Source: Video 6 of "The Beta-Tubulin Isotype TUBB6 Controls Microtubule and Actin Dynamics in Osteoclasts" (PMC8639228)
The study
The authors knock out the beta-tubulin isotype gene Tubb6 by CRISPR/Cas9 in mouse RAW264.7 cells, turn the cells into osteoclasts (giant multinucleated bone-resorbing cells) with RANKL, and examine the microtubule and actin cytoskeletons. Osteoclasts adhere through podosomes, small actin-rich adhesive structures that can be arranged in a belt.

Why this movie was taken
It belongs to a wild-type/knockout pair (Videos 5 and 6) used to follow individual podosomes; this file is the Tubb6 knockout. The single grey channel is LifeAct-mCherry, which labels F-actin, so brighter means more F-actin; podosomes are followed in this signal. Live spinning disk confocal imaging at 37°C, 100x objective. The methods state one image per second for 10 min; the file has 600 frames. The printed clock (min:sec) runs from 00:00 to 09:58. One panel; the field is 16 µm wide, no scale bar.

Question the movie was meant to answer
How do individual podosomes behave over time in an osteoclast without TUBB6, and how long does each last between appearing and disappearing?

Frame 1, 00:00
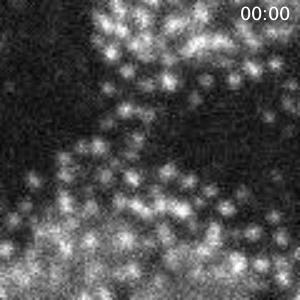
This osteoclast grips its substrate through podosomes, each built on a core of branched F-actin that is known to be nucleated by Arp2/3 and WASP-family proteins. Around the core lies a looser actin cloud with αvβ3 integrin, talin and vinculin. LifeAct shows the actin but not those adhesion proteins or the microtubules. Podosomes normally assemble, persist for about 1–5 min and disassemble (PMC3457939), so a belt moves or holds its place through turnover of its units rather than by their sliding. Microtubules help to organise and stabilise belts in osteoclasts, and this experiment asks how single podosomes live and die when the TUBB6 isotype is missing.

At the start the cell already has many assembled podosomes, seen as F-actin cores about 0.5 µm wide at half height. They crowd into two zones, above and below, where cores nearly merge within diffuse actin that is probably their shared cloud. Between these zones, separate podosomes are scattered across a narrow bridge, flanked by actin-poor areas that could be podosome-free ventral membrane or bare substrate. Cores differ in brightness, so their F-actin content differs; the dim ones may be growing or dissolving, which one frame cannot distinguish. The isolated podosomes will be the easiest to time from appearance to loss.

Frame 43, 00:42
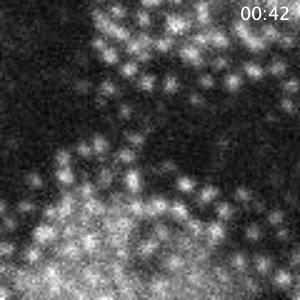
Podosomes are turning over one by one, each building or losing its actin core almost in place while its neighbours persist. A core at the upper edge of the lower zone dims steadily to about half its contrast within 40 s. On the bridge two faint cores vanish and the brightest one also drops by about half, thinning the link between the zones. Over the same time, a dim core just below the upper zone and another on the bridge brighten. So the faint cores seen at the start included both growing and dissolving podosomes. Loss probably means that branched-actin nucleation no longer keeps up with filament disassembly. The fading cores were already present at the start, so these are disassembly times, not lifespans.

Diffuse F-actin redistributes too: it thins in the upper zone, making cores more distinct, and strengthens across part of the lower zone beside a clearing pocket that still holds cores. This may be cloud remodelling, though cortical actin shifting into the focal plane could contribute.

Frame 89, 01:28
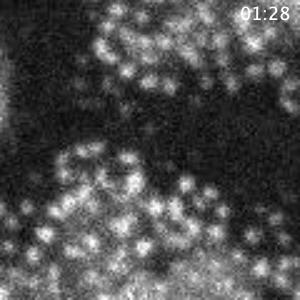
The lower zone now converts from a diffuse actin haze into discrete podosomes. The haze holds until about 00:57, then thins over the next 30 s, and compact cores stand out. This is not only unmasking: the dim core in the clearing pocket brightens in place, and another condenses from the haze to its upper left, so local actin nucleation is probably rising at these sites. The haze strengthened over about 40 s and then drained within another half minute, so it is a transient actin pool. Whether it feeds the cores or is cortex leaving the focal plane cannot be told from LifeAct alone.

The bridge keeps losing podosomes: its remaining cores fade to traces or vanish without visible replacement, so disassembly outpaces assembly there and the two zones are nearly separated. A large core at the lower zone's upper edge does the opposite: it has gained roughly 40% in F-actin signal since the start, and holds that level to the end of the interval.

A core-free F-actin band enters at the left from about 01:13, perhaps a protrusion of this cell or a neighbour.

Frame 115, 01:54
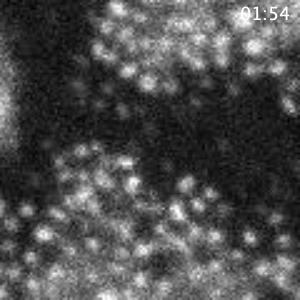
Disassembly now dominates the middle of the lower zone, and the discrete phase of the last interval proves short-lived for some podosomes. A bright core near the zone's upper edge holds until about 01:32, then falls to a faint trace by 01:54, while its right-hand neighbour persists. Loss is therefore controlled podosome by podosome, probably as local nucleation drops below filament turnover. The core up and left of the clearing pocket also spreads into diffuse actin. It is probably the one that condensed from haze after 00:57, which would give it a lifespan of about a minute or less. The large core is still strong at 01:32, then shrinks but survives.

Assembly continues elsewhere: two small podosomes on the lower zone's right flank brighten and compact, and cores emerge below the pocket as haze thins there. Several cores along the upper zone's lower margin fade, widening the gap. The core-free F-actin band advances inward, consistent with a protrusion, though its owner remains unclear.

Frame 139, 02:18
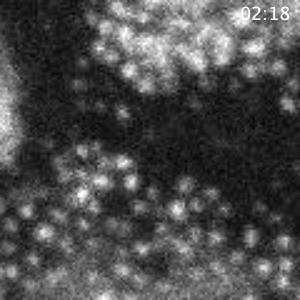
Actin in the two podosome zones moves in opposite directions. In the upper zone diffuse F-actin, rising gradually since about 01:10, keeps building until many cores merge into a bright mass. In the middle of the lower zone haze drains away and separate cores remain. As the zones change out of step, bleaching or whole-field focus drift cannot explain this; local regulation of cloud or cortical actin is more likely, though local membrane height could contribute.

At the lower zone's upper left, a broad F-actin patch sharpens by about 02:04 into one compact, bright core. A core was already distinct at this spot by 01:03, and blurred together with its neighbours between about 01:33 and 01:54, so the osteoclast is refocusing actin at an existing podosome rather than making one from uniform haze. Nearby, a thin, core-free actin streak about 3 µm long appears by 02:00 and largely dissolves by 02:18 without yielding an obvious podosome, so not all diffuse actin becomes a core.

Several cores on the lower zone's upper right edge dim, while their larger neighbour persists. The last clear bridge podosome brightens. It was among the brightest at the start, fell to less than half its contrast by about 01:00, but never vanished, so nucleation is resuming at a surviving site. The F-actin band at the left extends slightly farther.

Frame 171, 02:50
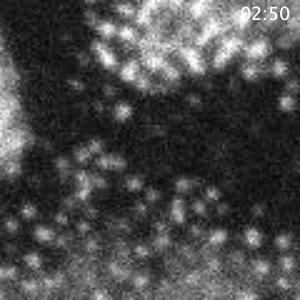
Podosome disassembly now shifts to the cluster at the lower zone's upper left. Its core to the right of the recently refocused one dims gradually, mostly after 02:34, to a weak remnant, and the surrounding haze drains. The refocused core stays bright until about 02:34, then weakens but survives. It can be followed back to about 00:20, so it has already lasted more than two minutes, with actin content rising and falling within that life.

The bridge podosome that began brightening again grows into a larger, rounder core, a clear isolated case of renewed assembly, while most of the gap stays empty.

Some cores change shape rather than just brightness. The two-lobed core in the lower zone stretches from a single one, and neighbouring cores on the upper zone's margin join into short bars as haze inside the zone becomes patchier. Fission and fusion of podosomes are known from other work, but two closely spaced cores growing unequally would look the same at this resolution.

The F-actin band at the left broadens at its lower end and is no longer core-free: a compact focus grows near its lower tip from about 02:34. The band therefore probably lies on the ventral, adhesive side of a cell and can support local nucleation, whether or not it is also protruding.

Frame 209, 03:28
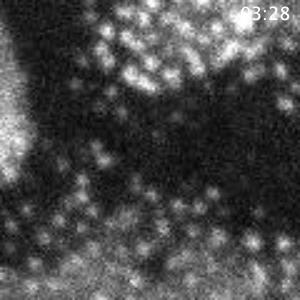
The isolated bridge podosome now loses most of its second build-up of actin. Its core is strong until about 02:56, then declines steadily to a faint spot by 03:28. This renewed rise and fall took roughly 70–95 s, but it is one pulse in a longer life, since the core was already bright at the start and dimmed without vanishing. The decline is about as gradual as the growth, suggesting a slow shift from nucleation to net disassembly rather than abrupt collapse.

At the upper zone's lower margin actin is regained. A core that had blurred into haze beside its neighbour strengthens from about 03:03 as a short bar and stands out as a separate core by 03:28. Both members of the pair were distinct before the haze built up, so this is refocusing at neighbouring sites, not fission.

The lower zone does the reverse: diffuse actin builds up, including a fresh patch near its middle, while several upper-edge cores fade. The large core there shrinks to about a quarter of its peak F-actin by 03:24. The two-lobed core shrinks to a single smaller one without producing two lasting daughters. Haze has again moved oppositely in the two zones, supporting local control. The band at the left advances slightly and keeps the compact focus at its lower tip.

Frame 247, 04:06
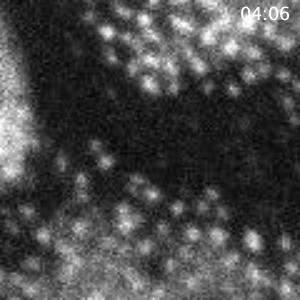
The osteoclast finishes dismantling podosomes in the gap between the zones and rebuilds others along its borders. The isolated podosome's last trace is lost around 03:50. Its second actin pulse thus took roughly 90–120 s from renewed growth to loss, but the core had held nearly the same place since the start, so the podosome lasted at least about 3 min 50 s. A new podosome replacing the old one at exactly this site is possible, though the core never disappeared in between. The other bridge remnants near the upper zone vanish too.

At that zone's lower margin, the two neighbouring cores separate and diverge: the left one weakens while the lower right one rounds up and persists. The next core along stretches and breaks into two weaker spots by 04:00, resembling fission, although unequal dissolution is possible. To their right, two podosomes regrow from faint traces against an otherwise dark background. Both sites held bright cores until about 01:40, so the adhesions may have outlived their strong actin phase, and a dense cloud is not required for a core to rebuild.

In the lower zone, the fresh actin patch disperses somewhat, then condenses after about 03:47 into a bright double core, repeating the haze-to-core sequence. Several upper-edge cores strengthen, including a pair at the site of the shrunken large core, while one at the far right dims.

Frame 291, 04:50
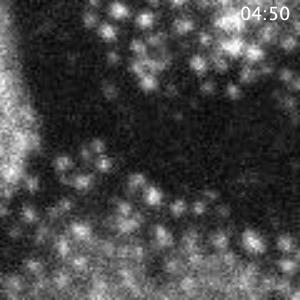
The upper zone now splits its actin budget. On its left, diffuse F-actin drains and several cores lose their identity in a loose mesh, opening core-poor gaps. Farther right, actin concentrates into a bright cluster, so control is local even within one zone. The podosome at the edge of the drained area rounds up and persists, which suggests its core maintains nucleation without a dense visible cloud. At the lower margin, the left-hand podosome fades to a trace, while the two that regrew from traces persist, one of them faintly.

In the lower zone, the double core that condensed after 03:47 weakens after about 04:35 but does not dissolve: its upper member stays compact and its lower one stretches sideways, so both have already lasted about a minute. To its upper left the osteoclast remodels a loose ring: one podosome grows, another appears between older neighbours, and a stacked pair becomes one core as its lower member is lost by about 04:40. That lower core is the one refocused near 02:04. Followed from about 00:20, it lasted roughly four minutes, one of the few lives seen from beginning to end. A far-right core brightens again; if it is the one that dimmed earlier, dimming does not always commit a podosome to loss.

The band at the left begins to lose F-actin in its upper part, while a separate core appears beside its lower tip from about 04:15.

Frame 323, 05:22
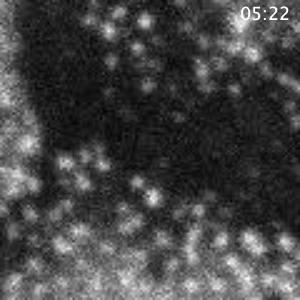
The F-actin band at the left now breaks up into podosome-like structures. It already carried a compact focus near its lower tip, and a second one condenses near its inner edge around 05:01–05:06 and persists to 05:22, while the actin around both drains and becomes patchier. This strengthens the view that the band is adhesive ventral actin able to support local nucleation, rather than only a smooth protrusion, though its owner is still unclear.

The lower right zone repeats the haze-to-core sequence on a larger scale: from about 05:06 diffuse actin resolves into separate cores and two short chains, suggesting that nucleation sites arise close together. Meanwhile the upper zone's right-hand cluster loses actin, and its left-hand mesh drains, mostly after 05:11. One core emerges from that mesh as a distinct podosome, while the one at its lower edge dims, so surviving without a dense cloud may be only temporary.

In the loose ring, most podosomes persist, but one adjacent pair trades strength: the inner core brightens as the outer fades. Neighbours less than a micron apart are thus regulated separately.

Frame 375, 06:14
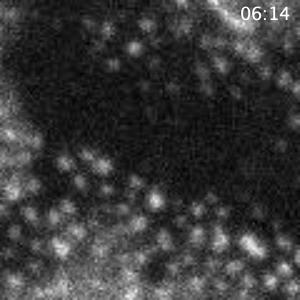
The osteoclast now loses actin from most upper-zone podosomes while keeping the lower zone populated by turnover. On the upper left, several cores dim together and one near the gap falls to a trace by about 05:48, yet a neighbour brightens after that, so general bleaching cannot explain it all. At the upper right, diffuse F-actin reorganises into a straight, core-free band, distinct by 06:05, possibly a bundle or cell margin.

In the loose ring, a podosome appears from near-empty territory around 05:39 and persists, while the core beside it peaks about then and shrinks. On the lower right, the chains break up into fewer, separate cores; the bright double core remains elongated throughout, so closely paired cores need not separate or merge quickly.

The left-hand band drains, especially in its upper part. Its inner-edge focus becomes two-lobed by about 05:30; after 05:48 the inner lobe disperses, while the outer one persists as a weak core to 06:14. The older focus near the lower tip fades by about 05:58, after more than three minutes, while haze beside it resolves into another bright core. Single nucleation sites in this band are thus replaced one by one, as in the main zones.

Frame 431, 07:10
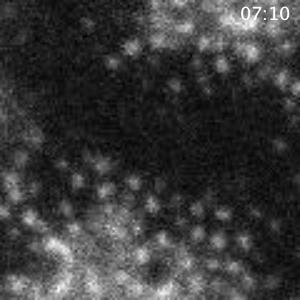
The osteoclast rebuilds diffuse F-actin in the upper zone, reversing the recent loss. From about 06:33 haze spreads through its middle and right, and the straight band broadens into it, which argues against a fixed bundle or cell margin. At the zone's left end cores still dim, but the podosome at the gap edge persists, and below the haze a faint podosome grows and holds.

In the lower right, the double core loses its outer half after about 06:23 and is a single round core by 06:51. The pair therefore resolves by one partner dissolving, probably as separate nucleation sites, rather than by fusing. Farther right, several cores fade.

Haze advances toward the loose ring, where a large core fades after 06:51 while the one below it strengthens; two cores beneath the ring dissolve by about 06:42. At the edge of this haze a compact core stretches into an arc around an actin-poor pocket, suggesting nucleation spreads along that border. The left-hand band keeps draining.

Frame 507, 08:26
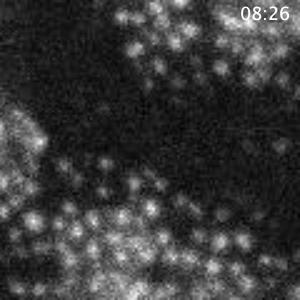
The osteoclast now converts much of the diffuse F-actin it had rebuilt into discrete podosomes in both zones. In the lower zone, haze beside the loose ring gathers into irregular bars by 07:48, which resolve into several round cores by 08:26. The upper zone's left half follows a similar course, gaining distinct cores by about 08:01. Branched nucleation has probably become focused at separate sites, although cortex leaving the focal plane could help unmask them.

The arc around the actin-poor pocket stays bright until about 08:01, then breaks down to weak remnants, so it was a transient assembly. Nearby, an elongated podosome rounds up and persists. The podosome at the upper zone's gap edge also survives, while its outer neighbour vanishes by 07:48 and two others later appear below.

The left-hand band reverses its draining: from about 07:23 it rebuilds F-actin and forms a sharp, rounded rim. The core at its inner tip, which had held its place as a weak spot since 05:30, roughly doubles in contrast by 08:13. Neither tip nor rim visibly advances, so this looks more like renewed nucleation at a lasting podosome site than active protrusion. Ownership of the band is still uncertain.

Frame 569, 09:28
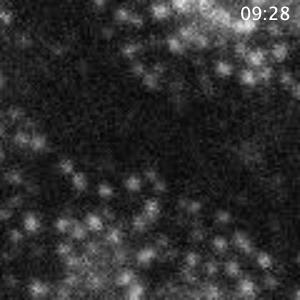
The osteoclast now drains diffuse F-actin from the left-hand band and much of the lower zone, leaving separate podosomes. The band's rim does not advance. Its lower part thins by about 08:57, and the tip core outlasts it, staying bright until about 09:00 and ending as one of two weak, adjacent cores. This fits a podosome territory losing its cloud better than a protrusive edge.

Between band and lower zone, a faint pair fades to traces by about 08:47, then brightens again at nearly the same positions after 09:07. Nucleation probably resumed on surviving adhesion sites, though new podosomes forming there would look the same; either way, lifespan depends on how the dim phase is counted. Beside them, an outer podosome dissolves by 09:28 while the one below strengthens. A large lower-zone core persists throughout.

In the upper zone, haze spreads inward again after 09:07 and blurs several cores, while the long-lived gap-edge podosome weakens. Faint actin spots also appear in formerly empty territory at the far upper left, suggesting new assembly.

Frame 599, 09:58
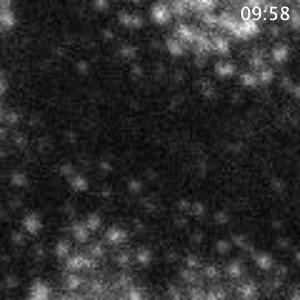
The osteoclast ends the recording by clearing podosomes from the borders of the gap, while diffuse F-actin builds again in the upper zone and actin concentrates at a few sites deep in the lower one. Along the lower zone's upper edge several cores dissolve: the two-part core right of centre is nearly gone by 09:48, and another shrinks to a trace by 09:58. The pair that had re-brightened now splits in fate, its outer member fading while the inner persists. Deeper in, one core strengthens and haze condenses into a short bar, although the haze overall keeps thinning there.

The left-hand band's two weak cores disappear by about 09:43, the tip core having lasted more than four minutes. In the upper zone, inner haze sharpens into bars and cores; the gap-edge podosome fades to a weak remnant, and its lower neighbours nearly vanish. The far-left actin patch brightens, and a small core appears in empty territory by about 09:48, supporting new assembly there.

Overall, podosome lives here range widely. Some cores come and go in one to two minutes, but many hold their place for more than three, often dimming and brightening in between. Whether TUBB6 loss changes this needs matched wild-type tracking across several cells.

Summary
This TUBB6-deficient osteoclast remodels its adhesion by building and dissolving podosomes one at a time. Each has an F-actin core, probably made by branched nucleation, and cores mostly assemble and fade near where they arose rather than travelling. At 00:00 a bridge of separate podosomes links two crowded zones. Losses outpace replacement there, so the zones are nearly separated by 01:54 and the bridge is gone by 04:06. Border losses leave a wider gap at 09:58.

Diffuse F-actin also rises and falls over one to two minutes, often out of step between zones: the upper zone fills from about 01:10 to 02:40 while the lower drains. Haze repeatedly resolves into cores (00:57–01:28, 03:47–04:06, 05:06–05:22, 07:10–08:26), but some podosomes appear without it. A separate actin band at the left, of uncertain ownership, expands to about 04:06, carries podosome-like cores from about 02:34, then drains. No stable belt forms in this field; the paired wild-type field shows none either, and has similar haze. Bleaching may add to the later overall dimming, but cannot explain local brightening.

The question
The movie answers this partly. Podosomes behave as independent units, with neighbours less than a micron apart having different fates. The isolated bridge podosome is bright at 00:00, dims to less than half by 01:00, brightens again from about 02:00 to a second peak before 03:00, and is lost around 03:50: at least 3 min 50 s, with two actin pulses. A core in the lower zone is followed from about 00:20 to 04:40, roughly four minutes. Cores condensing from haze vary: one stayed compact for about a minute (about 00:57–01:54), while both members of the pair formed after 03:47 lasted well over 90 s. The upper gap-edge podosome and the core at the band's tip each persisted for more than four minutes.

Automatic tracking, sensitive to its detection threshold, loses half of newly appearing cores within about 50–75 s but keeps a quarter for about three minutes. Crowding and dim phases break tracks, so short lives are overcounted. The wild-type movie, tracked the same way, gives a similar median (about 70 s) with fewer long lives (a quarter beyond about 2 min 20 s). With one field each, at different podosome densities, I would not call this an effect of TUBB6 loss.

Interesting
Diffuse actin often precedes clusters of cores. It may be a local pool from which nucleation becomes focused; cortex moving through focus is the alternative, and some cores that seem to condense were there before the haze hid them. The sequence is well supported, its cause is not. Imaging LifeAct with Arp3 or WASP and a membrane marker in z-stacks, then inhibiting Arp2/3, would test this.

Several podosomes dim and brighten again at the same place: the bridge core (dim about 01:00–02:00), two at the upper zone's margin (dim about 02:40–03:20), the band's tip core (dim until about 07:20), and the pair between the band and lower zone (08:47 to after 09:07). The adhesion may outlive its strong actin phase, which would change how lifespan is counted. I am confident of the re-brightening, moderately sure of identity. Vinculin or talin imaged with LifeAct would show whether a site persists.

Diffuse actin rises and drains in different zones at different times, suggesting local regulation, perhaps by Rho GTPases, myosin or microtubules. I am confident of the asynchrony but guessing at the cause. RhoA sensors, microtubule imaging and myosin inhibition, compared with wild type, could separate these.

